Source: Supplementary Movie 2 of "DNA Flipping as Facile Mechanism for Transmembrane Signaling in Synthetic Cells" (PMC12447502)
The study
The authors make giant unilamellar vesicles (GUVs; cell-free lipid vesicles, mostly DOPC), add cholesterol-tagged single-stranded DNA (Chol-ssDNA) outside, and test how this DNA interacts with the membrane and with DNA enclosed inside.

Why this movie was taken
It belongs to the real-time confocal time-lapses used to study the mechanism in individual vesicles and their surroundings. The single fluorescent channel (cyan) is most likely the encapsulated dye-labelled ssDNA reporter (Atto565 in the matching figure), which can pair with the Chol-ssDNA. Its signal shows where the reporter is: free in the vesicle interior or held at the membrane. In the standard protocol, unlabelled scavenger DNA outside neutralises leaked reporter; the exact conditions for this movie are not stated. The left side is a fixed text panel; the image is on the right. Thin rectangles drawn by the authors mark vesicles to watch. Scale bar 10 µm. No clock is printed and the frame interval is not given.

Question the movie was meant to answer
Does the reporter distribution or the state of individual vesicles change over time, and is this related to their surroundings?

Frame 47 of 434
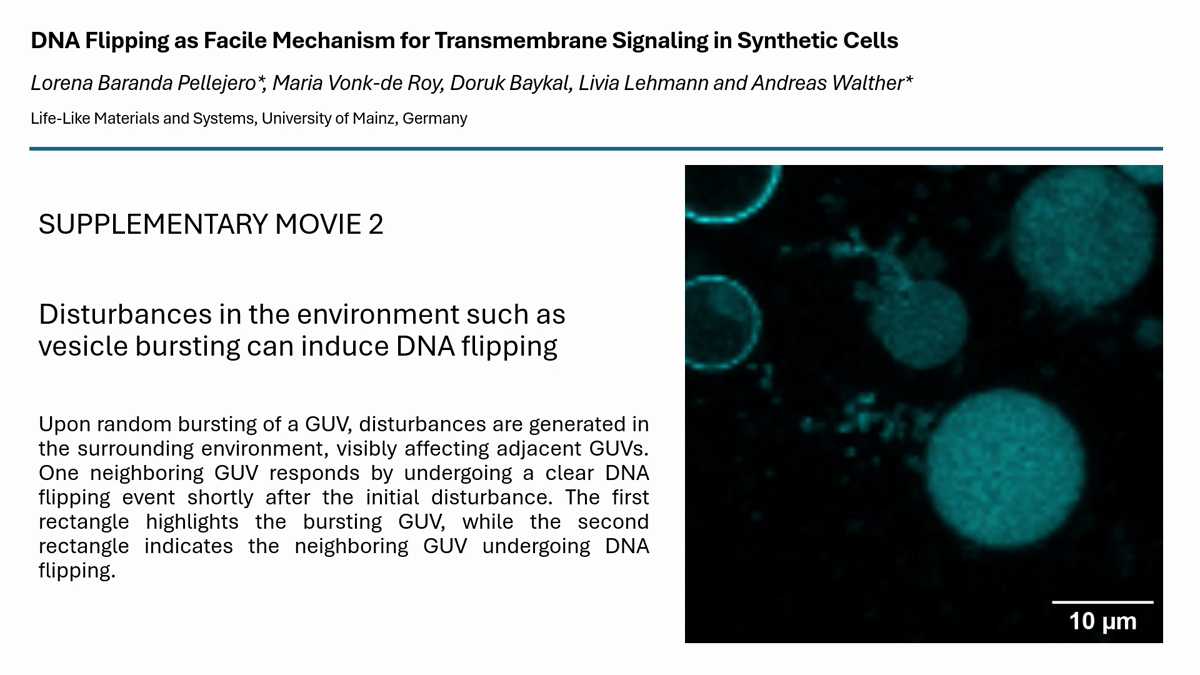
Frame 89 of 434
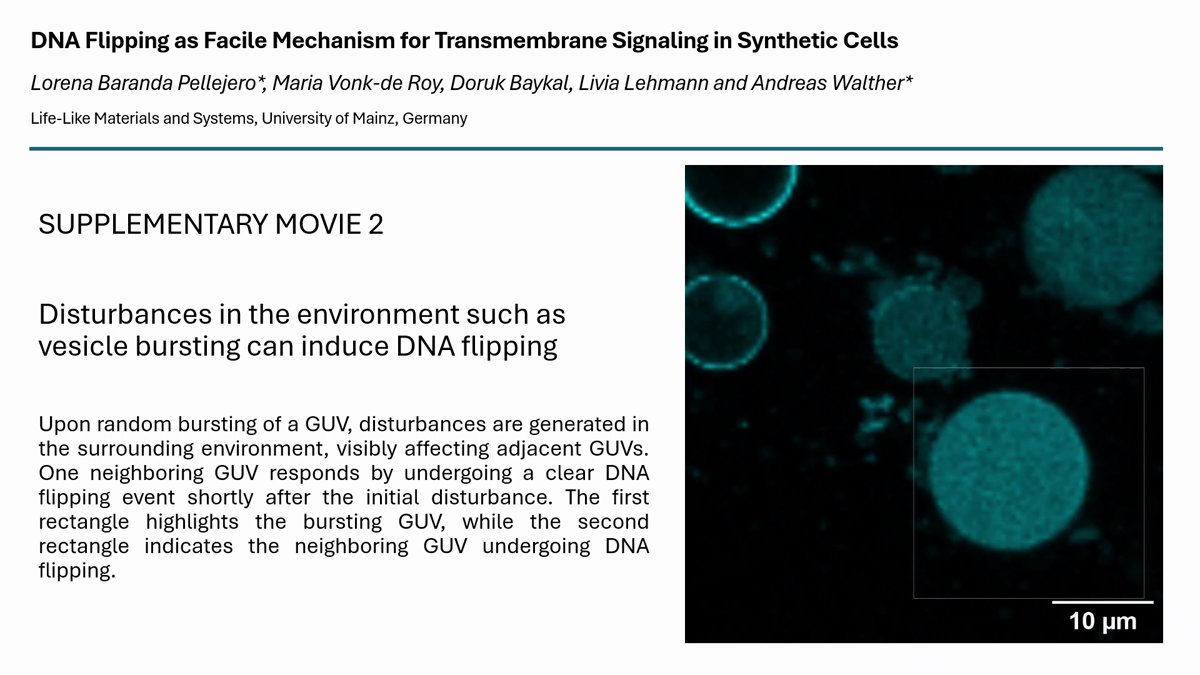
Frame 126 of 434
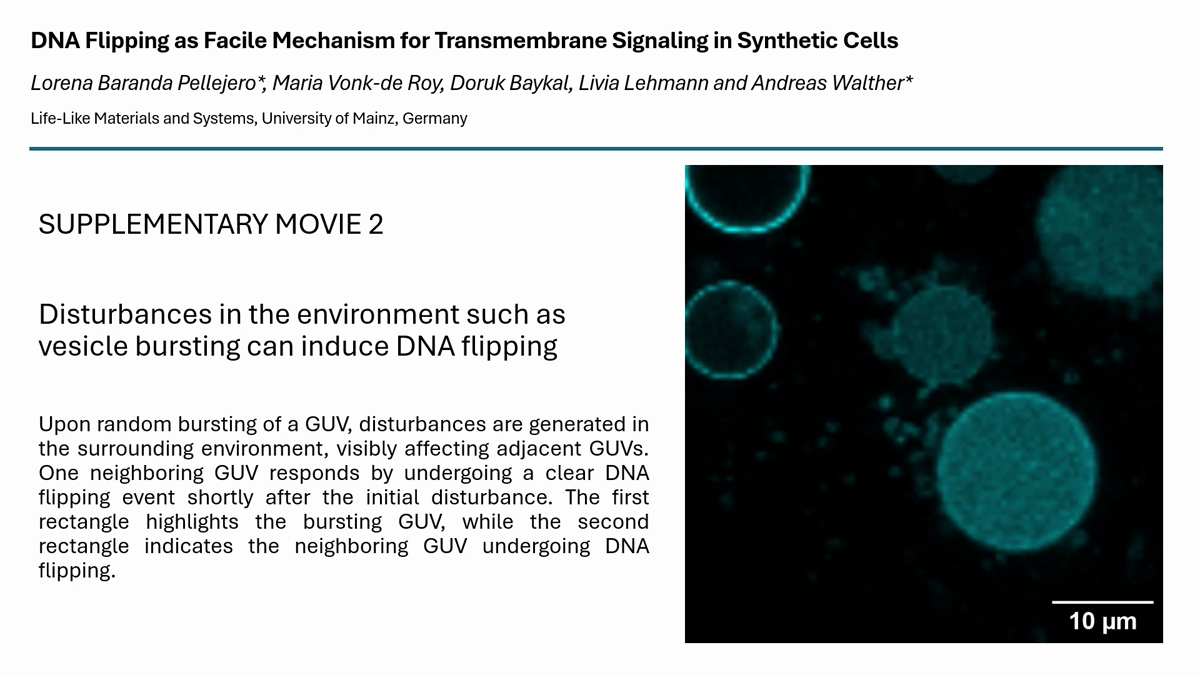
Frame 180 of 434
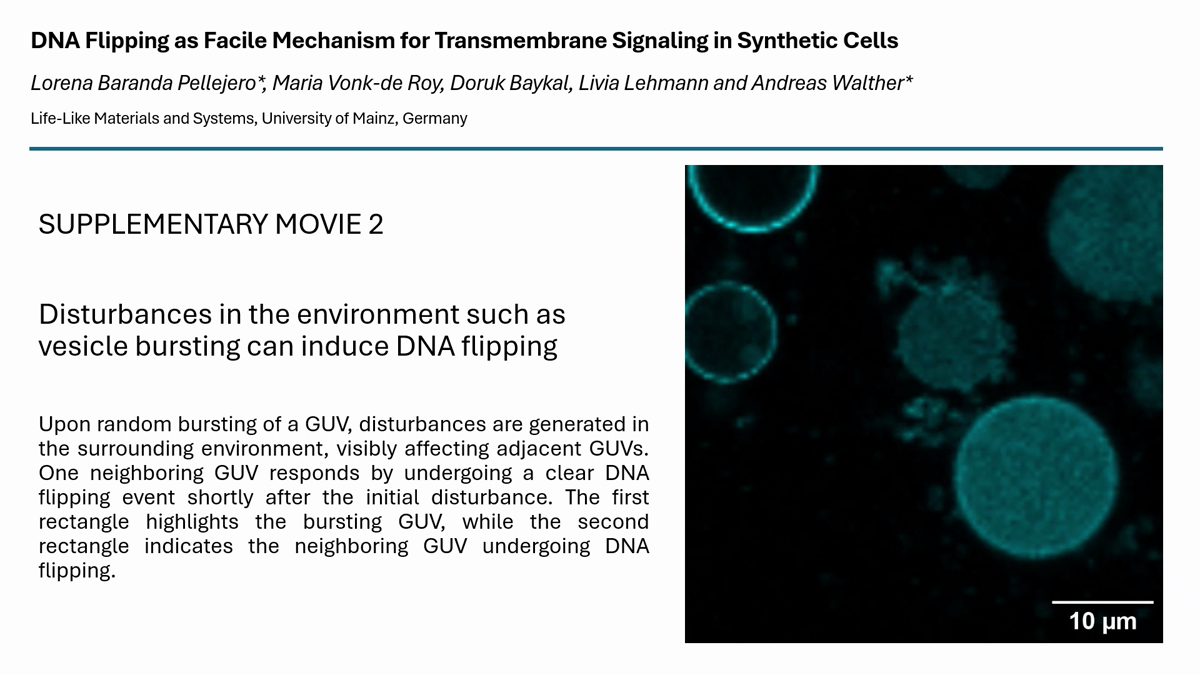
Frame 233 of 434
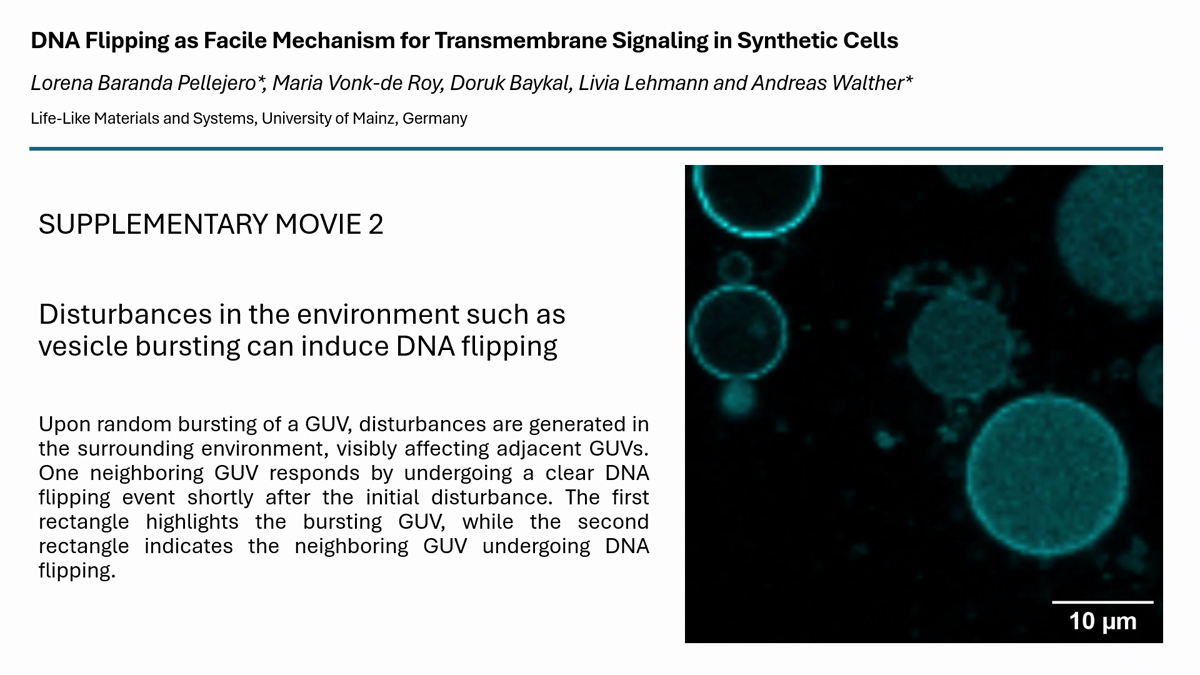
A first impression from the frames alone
Stepwise flipping with a sawtooth in size, as if the vesicle swells, opens and reseals in cycles. From the notes: the vesicle narrows by about 2% at frame 62 and again near frame 198, widening after each. Rim gain restarts at each step, from a different side the second time, and a fainter haze near frame 96 suggests another opening. Established: osmotically swollen vesicles can undergo repeated cycles of swelling, brief pore opening and resealing. Inference: each cycle may admit a small dose of Chol-ssDNA, giving a graded, countable response instead of an all-or-none switch. The neighbour's burst could then be incidental. A second vesicle also narrowed near frame 198, so that step may be partly focus.

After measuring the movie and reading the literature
DNA enters vesicles as they swell and burst
In two of five artificial lipid vesicles tracked while outside DNA was gaining access to their inside, the vesicle shrank within one image, a faint glow appeared outside, and the membrane lit up on that same side before the vesicle grew again, as if it had briefly burst and resealed.

The first reader's sawtooth is there, but its cause was not testable: there is no z-stack, osmotic series or second dye. Movie 3 flips with no size drop, and movie 4 cannot decide. A clear drop at flip onset is seen in 2 of 5 flipping vesicles with usable tracks.

In the main movie, 81 distinct images, the bright vesicle's three largest one-image shrinkages are at 62 (-3.3%), 198 (-2.2%) and 96 (-0.7%), against noise of 0.27%. A second edge method confirms the first two and leaves 96 marginal.

Frame 62 is the strong case. A cloud of fluorescence appears outside at upper right and largely fades by the next image; the rim first lights on that side; and the vesicle jumps 0.75 um the other way. Shrinkage, outflow, recoil and local entry together are what a brief pore in a stretched membrane should give.

Movie 1, the paper's own example, repeats it once. After steady swelling, the image where the rim appears holds the largest shrinkage of 129 steps (-1.46%), the largest movement of 127, and the largest haze rise of 127 in the sector where the rim starts. Neighbours do not drop comparably. Haze summed over all clear sectors is unremarkable (10th of 127).

The claim of repeated doses rests on 1 vesicle and is weaker. At 198 the rim makes its biggest single step, eight times larger in proportion than contraction alone would give (35% against 4.5%), yet the left ring vesicle shrinks 4.6% in the same image, so focus or a shared disturbance is possible. At 96 all signals are small. Angle matching does not single out 96 or 198. And 72% of the rim gain comes between the three event images, so entry is not purely stepwise: continued entry through lasting small defects is a live rival.

Swell-burst cycles are well known. What I did not find in a limited open-access search is their coincidence with the start of anchored-DNA flipping. The paper reports pores but says flipping has no multiple stages and opens no pores passing small molecules. Its dye tests show lumen intensity. A jet of 7-10% of the volume would hardly change that: here lumen went from 109 to 107 at frame 62. That is inference. Radius tracking in the dye recordings, and flipping at graded small osmotic differences in 3D, would decide it.

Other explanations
1. Focus change. For: three vesicles shrink together at 198; satellites drift in and out of view. Against: neighbours stay steady at 62 and 96 and in movie 1; one-sided rim and haze; the top-left ring is unchanged at 198. About 10% for 62, 40% for the size drop at 198.
2. Edge-fit bias from the new rim. A brighter rim should push the edge outward (inference; movie 4 small vesicles appear to widen as they flip); two edge methods agree on 62 and 198. Under 5% there; for 96, where the methods give 0.7 and 0.3%, about 35% that the size drop is noise or bias.
3. Knock from the neighbour's burst (authors' view). Burst at 20, opening about 11 distinct images later, after slight growth. About 30% as a contributing cause. Movie 1 has no burst noted by the authors; I did not search it for one.
4. Shrinkage from DNA changing leaflet, no pore. Does not explain haze or recoil. About 7%.
5. Haze from another vesicle bursting out of view. Does not explain the matching rim sector or the shrinkage. About 8%.
6. One shared disturbance opening two vesicles at 198. Not excluded: the left ring's rim peak rises 85.8 to 91.5 with unchanged width as its radius falls.
7. One opening at 62, then slow continuous entry through lasting small defects (the authors' dithionite result, a check, allows it). Fits the gain between events; does not explain the step at 198. About 35-40% against 'three doses'.

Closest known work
PMC4197780 (opened), the nearest: vesicles in a hypotonic bath repeatedly swell, open pores (about 1 s), lose part of their contents and reseal. Same: size sawtooth, outflow, resealing. Different: imposed osmotic differences, no DNA, no inward passage of an anchored molecule. Left as new: the coincidence of such an opening with the onset and side of Chol-ssDNA flipping (2 of 5 vesicles).
PMC10859933 (opened): osmotic cycles deliver solute through pulsatory pores; cites theory that 1 mM gradients suffice for poration. Different: cargo enters by budding, not as anchored DNA at a pore.
PMC12447502 (source, opened): defect-nucleated flipping, no size or cycle measurement found.
PMC8323123 (abstract only): light-made transient pores load cargo into DNA-containing vesicles. Different trigger and cargo.
PMC7794472 and PMC7432884 (abstracts only): peptide entry linked to membrane curvature or deformation; no swell-burst coupling stated there.

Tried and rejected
'Step-only' entry: rejected, since only 28% of the rim gain falls in the three event images. Angle matching as proof of events 96 and 198: rejected, they rank fifth and sixth. Movie 1 haze in all directions: not significant (10th of 127); only the 30 deg sector stands out. Movie 4: one flip tracker and one control lost the vesicle; small vesicles are limited by rim-induced edge shift. First movie 1 corner-vesicle fit diverged and was redone; neighbour fits there are coarse, and the small filled one is still changing before frame 76. Top-right vesicle radius too noisy (sd 1.8%) as a focus control. Long-term radius growth was not read as area growth, since focus drift can contribute. First crop cut the panel top and was replaced.

